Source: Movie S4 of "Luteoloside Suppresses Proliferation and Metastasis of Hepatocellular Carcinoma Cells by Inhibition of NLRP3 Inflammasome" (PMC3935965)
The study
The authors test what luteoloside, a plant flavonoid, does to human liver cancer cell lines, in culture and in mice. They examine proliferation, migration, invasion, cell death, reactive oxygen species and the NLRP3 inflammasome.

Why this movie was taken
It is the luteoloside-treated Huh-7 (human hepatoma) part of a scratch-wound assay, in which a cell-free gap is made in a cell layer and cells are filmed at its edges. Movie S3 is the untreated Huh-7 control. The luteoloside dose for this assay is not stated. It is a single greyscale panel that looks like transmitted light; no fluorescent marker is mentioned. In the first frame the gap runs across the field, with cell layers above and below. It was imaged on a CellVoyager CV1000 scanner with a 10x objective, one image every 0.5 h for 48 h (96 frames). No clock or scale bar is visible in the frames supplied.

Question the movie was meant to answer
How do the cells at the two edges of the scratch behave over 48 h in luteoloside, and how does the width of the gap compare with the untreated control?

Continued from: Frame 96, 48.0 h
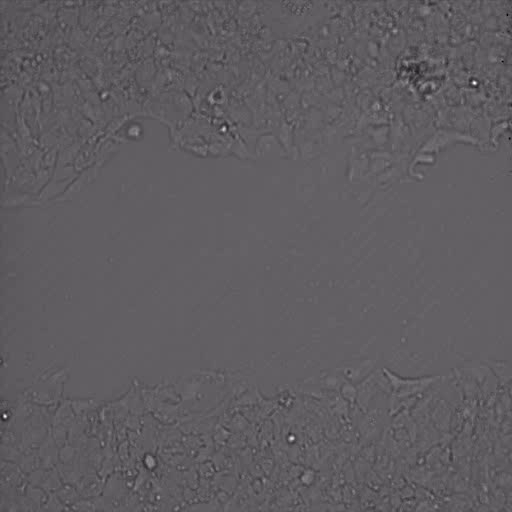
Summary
Huh-7 cells close a scratch by extending lamellae, anchoring them and pulling on junction-linked neighbours, while division adds cells behind. Under luteoloside closure was slow and incomplete. The gap fell from about two-thirds of field height at 0 h to just under 0.6 at 9.1 h, half at 23.2 h, about 0.46 at 33.3 h and a little over two-fifths at 48 h. Both sheets contributed, and the upper left group moved most.

Edge cells repeatedly spread, contracted and respread. Cells also divided: a lower edge cell showed a plate-like central bar at 6.1–7.1 h and two daughters at 7.6 h, and an upper edge cell rounded at 10.1 h was two daughters at 10.6 h. Further probable divisions followed at about 21 h and 27–34 h, and daughters mostly stayed beside each other. A shared lamella formed at the upper right by 33.3 h, then became angular by about 39 h. Later, concave margins, probably under actomyosin tension, dominated.

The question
In luteoloside both edges advanced slowly and unevenly, and nearly stopped after about 34 h with the wound open (compare 0, 9.1, 23.2, 33.3 and 48 h). The untreated culture, Movie S3, began with a gap of about the same width and closed it much further: roughly 0.54 of the field at 9.1 h, just over a third at 23.2 h, about a quarter at 33.3 h and a fifth at 39.4 h. By 48 h its sheets had merged over more than half the field's width, leaving well under a fifth of the starting gap. Treated cells removed only about a third. The two cultures differ little at 9 h and diverge afterwards. This fits slowed closure under the drug, but it is one field each at an unstated dose.

Neither movie separates migration from proliferation. Division was not abolished, and death was never clearly shown, although a cell beside the dense clump that stayed rounded for some 18 h became granular by about 21 h. In neuroblastoma cells luteoloside causes a slight G0/G1 arrest (PMC9966487), so fewer new cells behind the edge could contribute. Control edge cells also round and respread, so those shape changes alone are no sign of drug action.

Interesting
First, the bay beside the upper left projection hardly moved between about 14 and 40 h, while the flank to its left advanced some three cell lengths; a smooth arc lines it at 48 h. In other epithelial gaps, recessed edges like this advance faster than protruding ones and carry the strongest actomyosin cable (PMC4510701). Here a cable may be absent, or may span neighbours without closing the bay. Confidence is good in the shape, low in the mechanism. Test with F-actin and phospho-myosin imaging, laser cutting and myosin inhibition, in treated and untreated cells.

Second, many edge cells contract and respread without lasting advance, as a lower edge cell did at 6.6–7.1 h, and the right-hand lamella was lost after hours. Adhesions may turn over too quickly, or contractility may outweigh protrusion. The reversals are certain, the cause is not, and whether they are commoner than in the control was not counted. Test by scoring protrusion lifetimes in both movies, then with live paxillin and actin reporters, traction microscopy and ROCK inhibition.

Third, a rounded cell appeared over bare substrate at 37.4 h, reached the upper edge and travelled about fifteen cell lengths along it by 44.0 h, then reversed slightly and stalled in the bay. It did not come from the edge cell it first touched. Drift is most likely; amoeboid crawling is possible. Confidence in the mechanism is low. Test with faster imaging, a membrane and viability dye, and tracer beads to reveal flow.

